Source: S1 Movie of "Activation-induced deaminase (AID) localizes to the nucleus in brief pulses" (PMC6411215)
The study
Activation-induced deaminase (AID) is a DNA-mutating enzyme that diversifies immunoglobulin genes. It must act in the nucleus, but earlier work, mostly on cell populations and fixed cells, found it mainly in the cytoplasm. The authors film fluorescently tagged AID in single living human cells to follow its location over time.

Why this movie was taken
It is part of the basic description of wild-type AID in untreated, proliferating cells. The cells are HT1080, a human fibrosarcoma line that attaches stably to the dish, transfected with AID-mCherry (shown in red; brighter means more tagged protein). Expression level differs between cells. There is one panel and one colour, with no separate nuclear or cell-cycle marker. Images were taken on a DeltaVision microscope at 37°C, 5% CO2, one every 10 min for 24 h (1440 min); the caption gives 144 frames, the file has 145. No clock is printed. Scale bar 90 µm.

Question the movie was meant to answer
Where is AID-mCherry within individual living cells, and does its distribution change or stay the same over 24 h?

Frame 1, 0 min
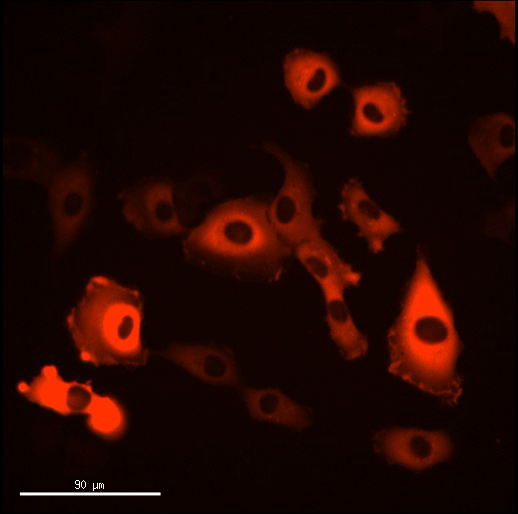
AID has to enter the nucleus to deaminate cytosines in immunoglobulin genes, but the same activity threatens the rest of the genome, so cells restrict its access. Other work shows that AID shuttles: it is imported through nuclear pores, exported by CRM1 through a C-terminal export signal, held back in the cytoplasm and degraded faster once in the nucleus. A still image shows only the net balance of these processes. Following single HT1080 fibrosarcoma cells for 24 h tests whether that balance is constant or broken by nuclear episodes, for instance at particular cell-cycle stages.

At the start, the balance lies strongly toward the cytoplasm. In every cell with a clear nucleus, AID-mCherry fills the cytoplasm and leaves the nucleus as a dark oval. Dim and bright cells share this pattern, so exclusion holds across a wide range of expression, although the brightest cells look saturated and cannot be compared quantitatively. The faint nuclear signal may be a little AID or blur from cytoplasm above and below.

The cells are mostly spread interphase cells, several with ruffled, probably motile edges. The upper pair, joined by a thin strand, may be recent sisters. One very bright cell is lobed and blebbed, perhaps stressed. No cell is clearly in mitosis.

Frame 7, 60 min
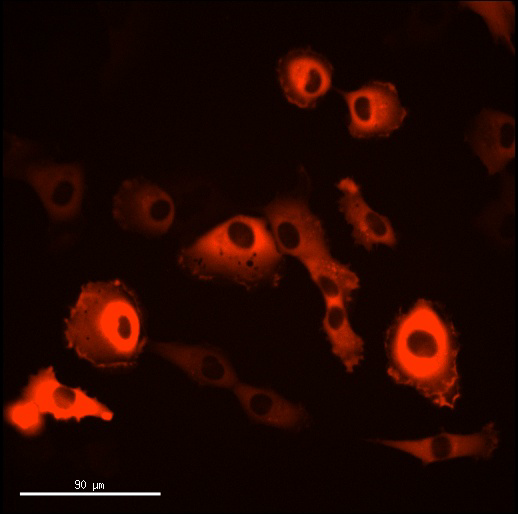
AID-mCherry stays in the cytoplasm throughout this hour, even as the cells crawl and reshape. Every clearly visible nucleus remains darker than the surrounding cytoplasm, with no nuclear burst at the 10-min sampling. This steady exclusion could still hide rapid shuttling, if export and cytoplasmic retention outpace import.

Actin remodelling and adhesion turnover probably drive the shape changes. The lower-right cell stretches into a spindle with a ruffled end and a thin tail, while the bright teardrop cell withdraws its pointed tail, mostly after 20 min, and rounds up somewhat without losing its nuclear boundary. From about 20 min, the large central cell gains AID-free round vacuoles behind its ruffled edge. These are probably macropinosomes, fluid-filled vesicles formed by ruffles, though other vacuoles are possible.

The "lobed" bright cell now looks more like two: a rounded body shifts around its nucleated neighbour and stands apart at 50 min. It could be a rounded or dying cell, or a large detached fragment.

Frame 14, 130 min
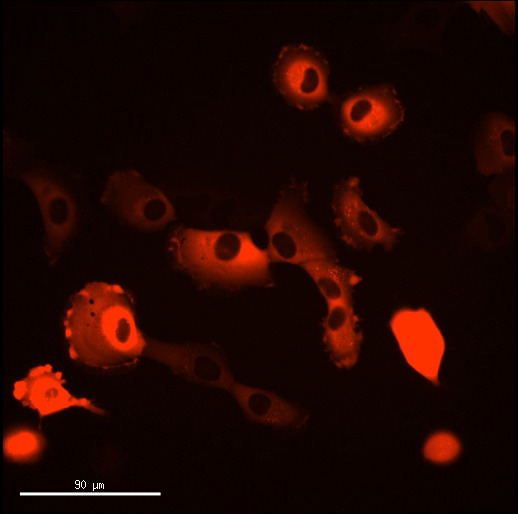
The first breaks in nuclear exclusion accompany cell rounding. The lower-right spindle cell withdraws its tail and shortens from 70 min, keeps a dark nucleus until about 120 min, and by 130 min is a smooth sphere with AID-mCherry throughout. This probably marks mitotic entry: the nuclear envelope breaks down and AID mixes passively, without needing import. Division would confirm this; detachment and death is the alternative.

The bright teardrop cell follows a different course. Its nuclear signal seems to rise by 100 min, the cell blebs, the nucleus becomes small and kidney-shaped by 120 min, and at 130 min the contracted, angular cell shows none. Mitosis, nuclear influx or early death could explain this; cell thickening and saturation could also mask a nucleus.

The lower-left round body is now separate, so it is probably a whole cell. Its blebbing neighbour's nucleus shrinks and loses contrast, perhaps from stress. Other clearly visible nuclei still exclude AID, so the loss is cell-specific.

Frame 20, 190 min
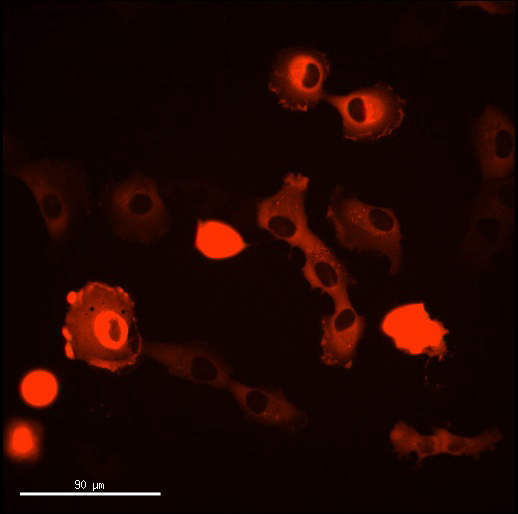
Mitosis explains the loss of nuclear exclusion in the lower-right cell. It stays round through 160 min, is two lobes by 170, and by 190 is a spreading pair of daughters, each with a faint darker nucleus. AID-mCherry thus mixes through the cell while the envelope is open, and exclusion starts to return within about 20 min of division. Rebuilt envelopes with renewed export and cytoplasmic retention probably restore it, or AID may be kept off the chromatin as the envelopes close.

The bright teardrop cell becomes a smooth sphere, turns two-lobed at 170 min and re-spreads, so mitosis is now likelier than death, although saturation hides any daughter nuclei. The large central cell keeps a dark nucleus until 180 min, then by 190 has rounded on a thin retraction fibre with no visible nucleus, probably entering mitosis. The lower-left blebbing cell also becomes a sphere; mitosis or death remains open.

Other clearly nucleated cells still exclude AID.

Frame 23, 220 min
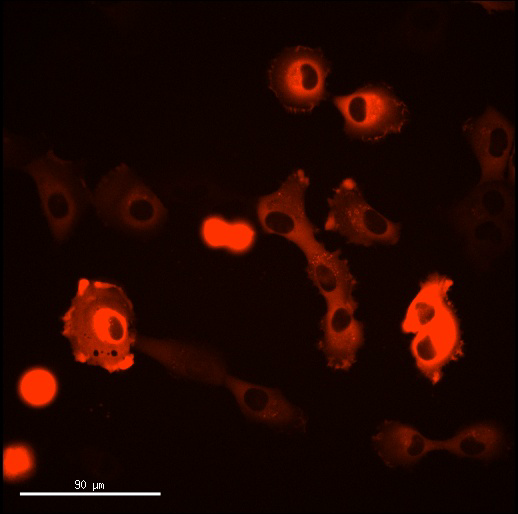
Nuclear exclusion is being rebuilt after mitosis, and the bright former teardrop cell now shows this directly. It has two small, faintly darker nuclei at 200 min, which become larger and darker by 220. This fits nuclei re-expanding as chromatin decondenses while export and cytoplasmic retention lower nuclear AID-mCherry; flattening and saturation may exaggerate the change. The cell therefore did divide its nucleus, though a notch between the halves does not yet prove complete cytokinesis. The lower-right daughters have moved apart on a narrow bridge, with clearer dark nuclei.

The rounded central cell stays spherical until 210 min and is two-lobed at 220, supporting mitosis. In the dim cell beside the lower-left ruffled cell, nuclear AID rises from about 0.4 of the cytoplasmic level at 210 to 0.8 at 220 while the cell is still elongated. Its lack of rounding sets it apart from the mitotic cells here, so influx into an interphase nucleus is at least as likely as early envelope breakdown. Its neighbour still excludes AID, so the change is cell-specific. The lower-left sphere has not divided.

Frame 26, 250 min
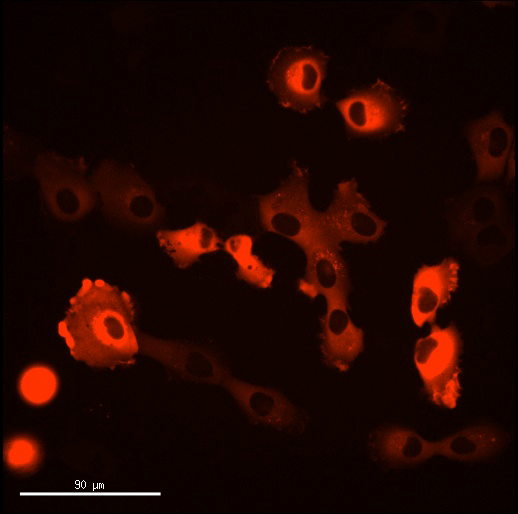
AID-mCherry has entered and left a nucleus without mitosis. In the dim cell beside the lower-left ruffled cell, nuclear AID reaches about 0.8 to 0.9 of the cytoplasmic level at 220 and 230 min, falls to 0.6 at 240 and is near its starting 0.4 to 0.5 by 250. The cell stays elongated and never divides, so this is an interphase event. AID filled this nucleus within about 10 min and was cleared over 10 to 30 min. A pulse of import or a lapse in export, followed by renewed export, could do this. So could envelope rupture and repair, known in other migrating cells, and without a nuclear marker these cannot be separated. Neighbours stay excluded, so the trigger is local to the cell.

The central cell's mitosis is confirmed: its halves part at 230 min on a thin bridge, and both spreading daughters show dark nuclei by 250. The bright cell's two halves also pull apart by 240 to 250, supporting cytokinesis. The lower-left spheres remain undivided.

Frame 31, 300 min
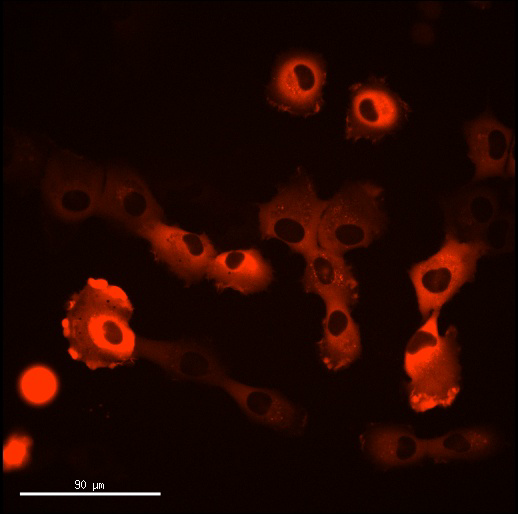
The dim cell beside the lower-left ruffled cell loses nuclear exclusion a second time. Its nuclear AID is about 0.4 of the cytoplasmic level at 260 min, 0.8 at 270, equal to the cytoplasm at 280 to 290, and back to 0.5 by 300. The cell stays elongated, so the barrier or transport balance has failed and recovered twice within one interphase. From about 260 to 270 a small AID-free knob sits on the nucleus at the end nearest its dim neighbour, probably a herniation. In HT1080 and other cells such blebs last for hours and are recurrent rupture sites [PMC13761373], so repeated envelope rupture and repair gains support, though pulses in import and export would also fit; lasting damage would not. Its neighbours remain excluded.

Recent daughters keep strengthening exclusion. In both the central and the bright right-hand pairs, nuclei grow and darken as the cells spread, consistent with G1 nuclear expansion and net removal of AID-mCherry. Their cytoplasm also dims, which may be thinning rather than AID loss.

In the central cluster, one cell carries perinuclear puncta, perhaps lysosomes retaining mCherry, and a faint spot over its nucleus that could be nucleolar AID or overlying vesicles. The lower-left spheres remain undivided after over an hour, making ordinary mitosis less likely.

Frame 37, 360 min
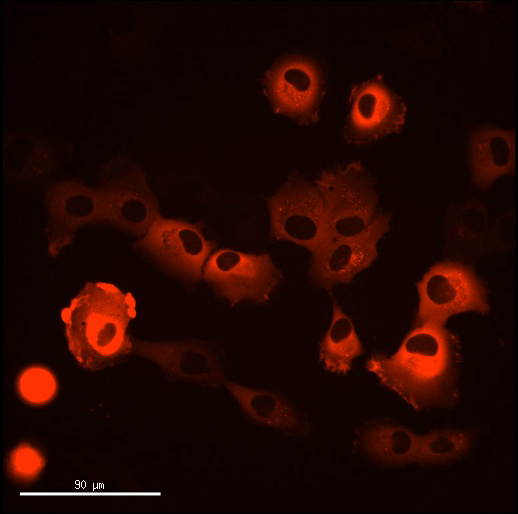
Nuclear exclusion of AID-mCherry is now the settled state in the recent daughters, as expected if net export and cytoplasmic retention persist through early G1. Both bright right-hand daughters keep sharply bounded, dark nuclei as they spread. The lower one swings its ruffles to a new side and becomes fan-shaped, with an indented nucleus against bright, probably thick cytoplasm, so actin-driven repolarization leaves the AID balance intact.

The same holds in the central cluster, where the lower cell pulls away, leaving a thin retraction fibre by 340 min. The neighbour's perinuclear puncta gather beside its nucleus, as lysosomes often do, while the nuclear spot weakens, making overlying vesicles somewhat likelier than stable nucleolar AID.

The dim cell shows no clear third loss of exclusion, though its contrast is low. The lower-left ruffled cell's nucleus looks smaller, lobed and less distinct, perhaps from thickening rather than AID entry. The two spheres still have not divided, favouring prolonged arrest or death over normal mitosis.

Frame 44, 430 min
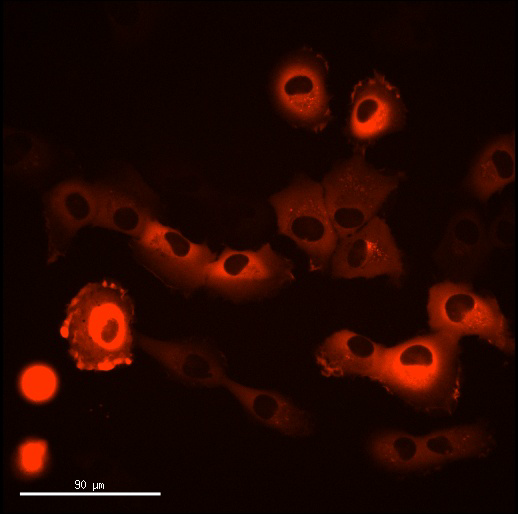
AID-mCherry enters the dim cell's nucleus a third time, while exclusion elsewhere withstands migration and cell contact. In the dim cell beside the lower-left ruffled cell, nuclear AID rises from about 0.5 of the cytoplasmic level at 370 min to 0.8 at 380 to 390, then falls back to 0.5 by 410. The cell stays elongated and the small dark knob persists at its nuclear edge, so recurrent rupture and repair at a weak spot or repeated transport pulses would fit.

The cell that left the central cluster loses its rear tail between 380 and 400 min and by 400 has met the fan-shaped bright cell. Its ruffles end up on the side away from the contact, as expected if contact suppresses local protrusion. Both nuclei stay dark, and the two cells keep different brightness, so nothing indicates AID passing between them.

In the cluster, the punctate cell spreads and gathers its puncta into a tighter cap beside the nucleus, probably through dynein-driven transport of lysosomes or related vesicles. Its nuclear contrast softens, but the cytoplasm also dims, so flattening is likelier than AID entry.

The lower of the two spheres shrinks and turns irregular, especially from 420 min, favouring death over delayed mitosis; the upper stays round and undivided.

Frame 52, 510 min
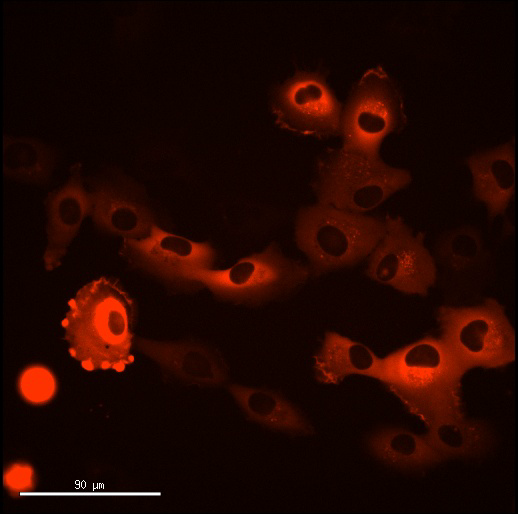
AID-mCherry stays excluded from most nuclei even as migration deforms them, but the dim cell admits it again at the end of the interval. In that cell, beside the lower-left ruffled cell, nuclear AID holds near 0.5 of the cytoplasmic level through 500 min and rises to about 0.7 at 510, a partial fourth loss of exclusion without rounding.

The upper-right cell pushes its ruffled front away from the central cluster but keeps its rear tether, which broadens into wide contact by 510 min. Its partner's nucleus becomes deeply notched at 510, probably squeezed by the cytoskeleton as the cell repolarizes, yet stays dark. Deformation alone therefore does not admit AID here.

In the punctate cell, the vesicle cap loosens and a discrete spot over the nucleus is clear again by 500 to 510 min. Its return makes nucleolar AID plausible again, since other work finds AID in nucleoli, but an overlying vesicle would look the same.

The lower-left ruffled cell's rim now carries more rounded blebs, perhaps from cortical contraction, while its nucleus regains a cleaner oval outline. The upper sphere is unchanged; the lower keeps changing shape as it shifts away, so active blebbing or loose attachment competes with simple death.

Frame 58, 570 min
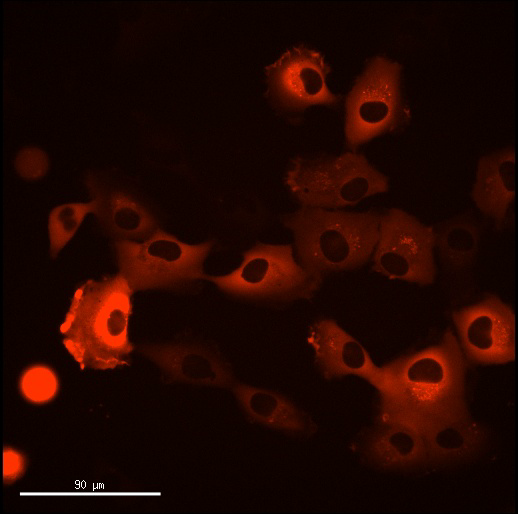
AID-mCherry probably loses its nuclear barrier to mitosis again, this time in the dim cell at the left margin. Still spread with a faint dark nucleus at 510 min, it is a smooth rounded body with no visible nucleus by 520 and stays so through 570, but only division would confirm mitosis. The elongated cell just beside it is changing too: by 570 it has lost its ruffled end, contracted and brightened, and its nucleus is two small, fainter dark lobes. This could be early mitotic rounding or a deforming nucleus blurred by thicker cytoplasm.

In the other dim cell, beside the lower-left ruffled cell, exclusion wavers rather than collapses. Its partly filled nucleus clears only to about 0.6 of the cytoplasmic level at 520, rises to 0.7 at 530 and is back at 0.5 by 550, so AID can enter partially and repeatedly in one interphase.

Elsewhere, exclusion holds. The deeply notched nucleus in the upper pair recovers an oval outline by 520, so the squeezing was reversible. In the punctate cell, the nuclear spot is gone by 570 while the cap persists, favouring an overlying vesicle over nucleolar AID.

The lower-left ruffled cell touches its upper neighbour from about 550, and its blebs concentrate on the far side, suggesting polarized contraction. The upper sphere is unchanged.

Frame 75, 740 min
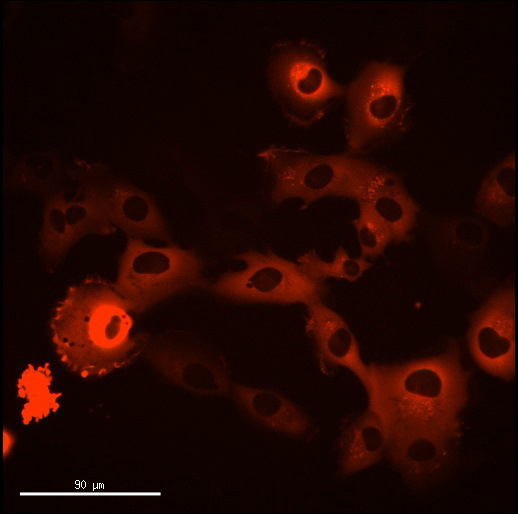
AID-mCherry now enters several interphase nuclei, most strongly in two sisters left of the central cluster, born of the central cell's mitosis. The elongated sister fills at 580 to 590 min, at 680 and at 720, each time to about cytoplasmic level or slightly above, and excludes AID again within 10 to 20 min without rounding or dividing. The broad sister rises from about 0.3 to 0.6 of the cytoplasmic level at 640 and at 690, clearing within 10 min. The dim cell beside the lower-left ruffled cell fills at 620 and again by 670. Pulses of import or lapses in export would fit. So would rupture and repair; a small dark body that grows beside the elongated nucleus from about 710 might be a herniation, though it follows the first fillings.

Mitosis opens other nuclei. The left-margin sphere becomes two-lobed at 580 and its daughters exclude AID by about 620. The contracting cell beside it is a sphere from 580, two daughters by 610 with dark nuclei by 630, so its lobed nucleus at 570 was probably early mitosis. A central-cluster cell loses its dark nucleus by 680, is two daughters by 710, and these exclude AID by 740.

The upper bright sphere elongates at 680 and pinches into two lobes at 690, which press together and bleb violently by 740. This suggests a failed or delayed cytokinesis after hours of probable mitotic arrest, with apoptosis possible. Its ruffled neighbour spreads evenly, gains vacuoles and stays excluded.

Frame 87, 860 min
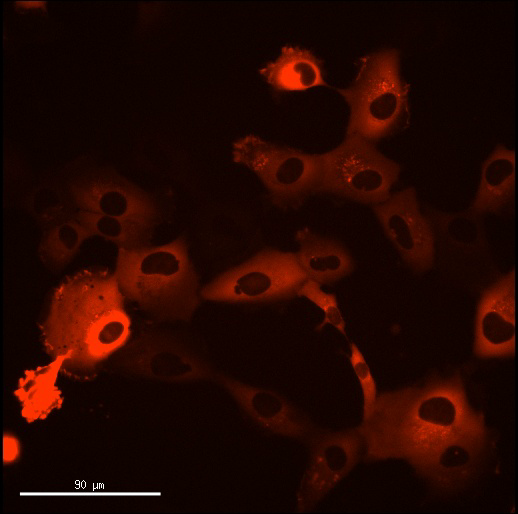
AID-mCherry enters nuclei by two routes in this interval, one mitotic and one not. In the narrow cell above the large lower-right cell, AID is excluded until about 790 min. By 800 the cell contracts around an indented nucleus, and from 810 it is a smooth spindle with no visible nucleus. Two daughters crawl apart by 840, probably along its retraction fibres, and both show dark nuclei by 860. Exclusion thus returns within about 20 min of division, some 50 min after the nucleus disappeared.

The elongated cell beside it fills its nucleus to about cytoplasmic level at 770, excludes AID by 780, fills again at 820 and clears by 840, without rounding. Its episodes now recur at roughly 40 to 60 min spacing, with the small dark body still beside the nucleus, which makes repeated rupture at a herniation plausible, though transport pulses remain possible. The dim cell, whose nucleus keeps its small side lobe, also fills partly at 790 to about 0.8 of the cytoplasmic level and recovers by 810. The elongated cell's broad sister stays excluded.

The lobed bright cell sends a process onto its ruffled neighbour by 860, which argues against completed apoptosis, unless the neighbour is pulling on a corpse.

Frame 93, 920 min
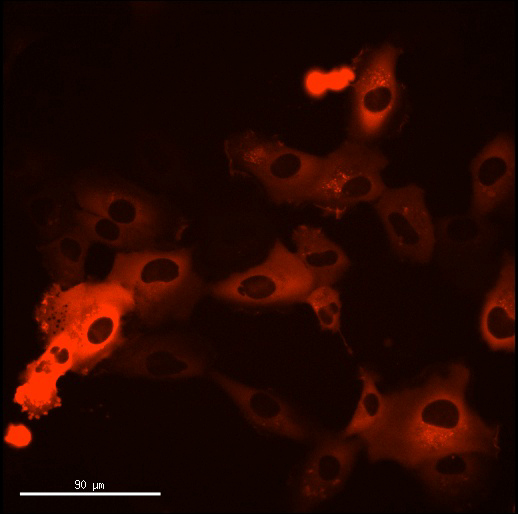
AID-mCherry floods the elongated cell's nucleus yet again, and its sister's at the same time. The elongated cell left of the central cluster holds nuclear AID at or slightly above cytoplasmic level at 870 to 880 min, then excludes it from 890 without rounding. Small dark bodies still flank this nucleus, so recurrent rupture and repair at a weak spot stays attractive, though pulsed transport could look alike. Its broad sister rises to about 0.7 of the cytoplasmic level at 870 and clears by 890; it has no obvious herniation. Nearby nuclei stay dark, so a focus shift does not explain the shared timing, which may be chance.

The uppermost cell probably enters mitosis: it withdraws its ruffles, its nucleus shrinks from view between 880 and 890, and the sphere becomes two-lobed at 920. Saturation hides daughter nuclei. The earlier daughters separate as their bridge thins, and both exclude AID, one from a lobed nucleus.

The lobed lower-left cell broadens against its neighbour and shows several small AID-free compartments. These could be fragmented nuclei after mitotic slippage, or vacuoles, so apoptosis looks less likely. The neighbour's cytoplasm brightens too, through overlap, thickening or possibly fusion.

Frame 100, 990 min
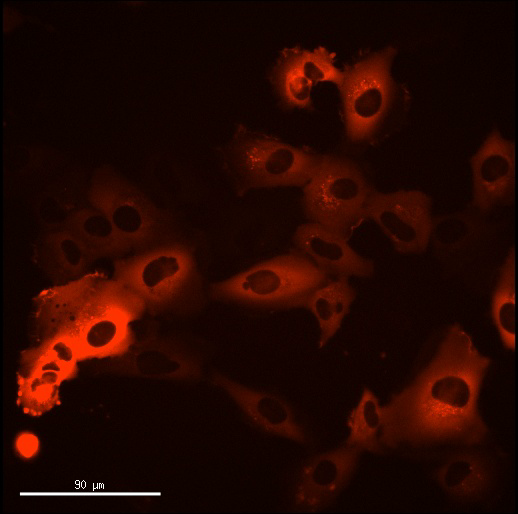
AID-mCherry enters another interphase nucleus, in the cell to the right of the punctate central cell, a daughter of the cluster cell that divided at about 710 min. Its elongated nucleus is dark at 940 min, indistinguishable from the cytoplasm at 950 and 960, partly cleared by 970 and dark again by 980 to 990. The cell never rounds, so a transient import/export imbalance or envelope rupture and repair would fit better than mitosis. No herniation is evident, so a visibly damaged nucleus may not be required.

The uppermost cell's mitosis is confirmed. One daughter spreads and reveals a nucleus by 940, the other by 950, and both nuclei darken by 990; bright material over one is probably overlying cytoplasm. The lower daughters' bridge is gone by 960, consistent with abscission.

The lobed lower-left cell spreads and resolves several AID-free compartments. Mitotic slippage into a multilobed or micronucleated state, with exclusion restored, now seems likelier than apoptosis, though some compartments may be vacuoles.

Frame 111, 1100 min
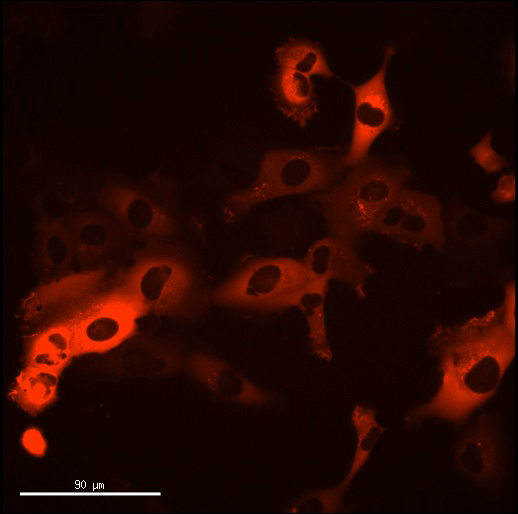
AID-mCherry loses its nuclear barrier to another mitosis, in the cell at the right margin. Its nucleus is still dark at 1040 min as the cell contracts, is gone by 1050, and two small, separate daughters are present by 1090. Neither shows a clear dark nucleus yet at 1100, as expected if envelope closure and net AID removal lag division, although their thick, compact shape could hide one. The upper cell linked to the recent daughters retracts sharply between 1080 and 1100 onto thin fibres, with an indented nucleus that still excludes AID. Earlier cells looked like this just before mitosis, but ordinary retraction is possible.

Interphase entry also recurs. The elongated cell left of the central cluster fills to about three quarters of the cytoplasmic level at 1010 to 1020 and again at 1050, each time clearing within 10 min. The dim cell, excluded since about 810, fills at 1060 to 1070 and partly at 1090. Both nuclei still carry a small dark lobe, as recurrent rupture would predict.

The lobed lower-left cell replaces many blebs with a ruffled margin, so it is probably alive, and its several AID-free compartments persist, favouring a multinucleated or micronucleated state. A dark seam against its neighbour makes fusion less likely.

To the right of the punctate cell, the elongated nucleus pinches into two lobes but stays dark, so deformation again occurs without obvious AID entry.

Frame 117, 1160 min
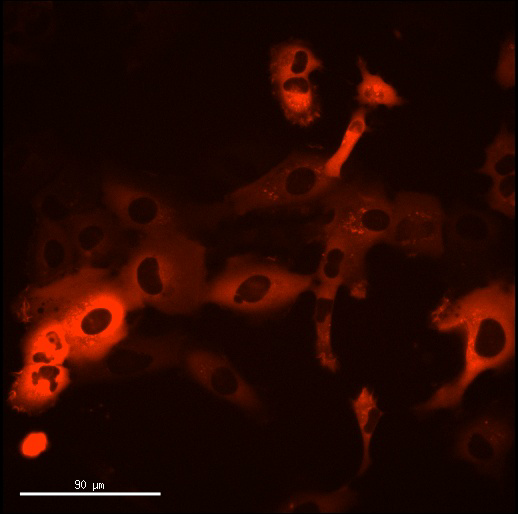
AID-mCherry crosses into nuclei by both routes again. The retracting upper cell was indeed entering mitosis: its nucleus is dark at 1100 min, gone by 1110, the cell is a sphere by 1120 to 1130, two-lobed at 1140 and two separate daughters by 1150. The lower daughter already shows a small dark nucleus at 1160; the other's is still obscured by thick, punctate cytoplasm. The right-margin daughters, uncertain at 1100, show dark nuclei by 1110 to 1120, so exclusion again returns soon after division.

To the right of the punctate cell, the pinched, two-lobed nucleus stays dark through 1150, then rises to about three quarters of the cytoplasmic level at 1160 without rounding. This is its second loss, and it weakens my view that deformation is harmless: strain may lead to delayed envelope rupture, although an import pulse or early mitosis remains possible until recovery or division is seen. The elongated cell left of the central cluster leaks gradually this time, partly filled at 1120 to 1130, near cytoplasmic level at 1140 and clear by 1160, with the small dark body still beside it. The dim cell fills too, at 1140 to 1150, and is dark by 1160.

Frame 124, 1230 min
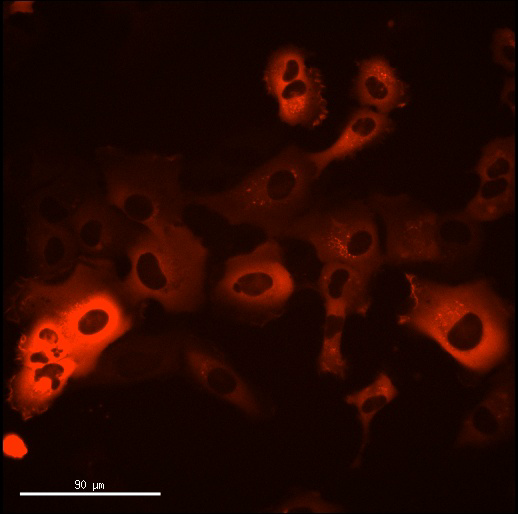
AID-mCherry repeatedly enters and leaves one interphase nucleus, in the cell to the right of the punctate cell. Its two-lobed nucleus, mostly filled at 1160 min, is only partly cleared at 1170, equals the cytoplasm at 1180 to 1190, recovers to about 0.6 of the cytoplasmic level between 1200 and 1220, and is lost again at 1230. The cell never rounds, so the early mitosis I left open is now unlikely. A pinched, strained envelope that ruptures and reseals would fit, but so would pulses of import or lapses in export; other pinched nuclei in the cluster stay dark. The dim cell's nucleus also fills partly at 1230, another loss.

The upper daughters rebuild exclusion: the second nucleus, hidden at 1160, is clear by 1180, and both enlarge as the cells spread in early G1.

The large lower-right cell retracts its tail by about 1200 and broadens its ruffled front, with transient AID-free vacuoles behind it, probably macropinosomes. Its nucleus remains dark throughout, so vigorous migration alone does not admit AID.

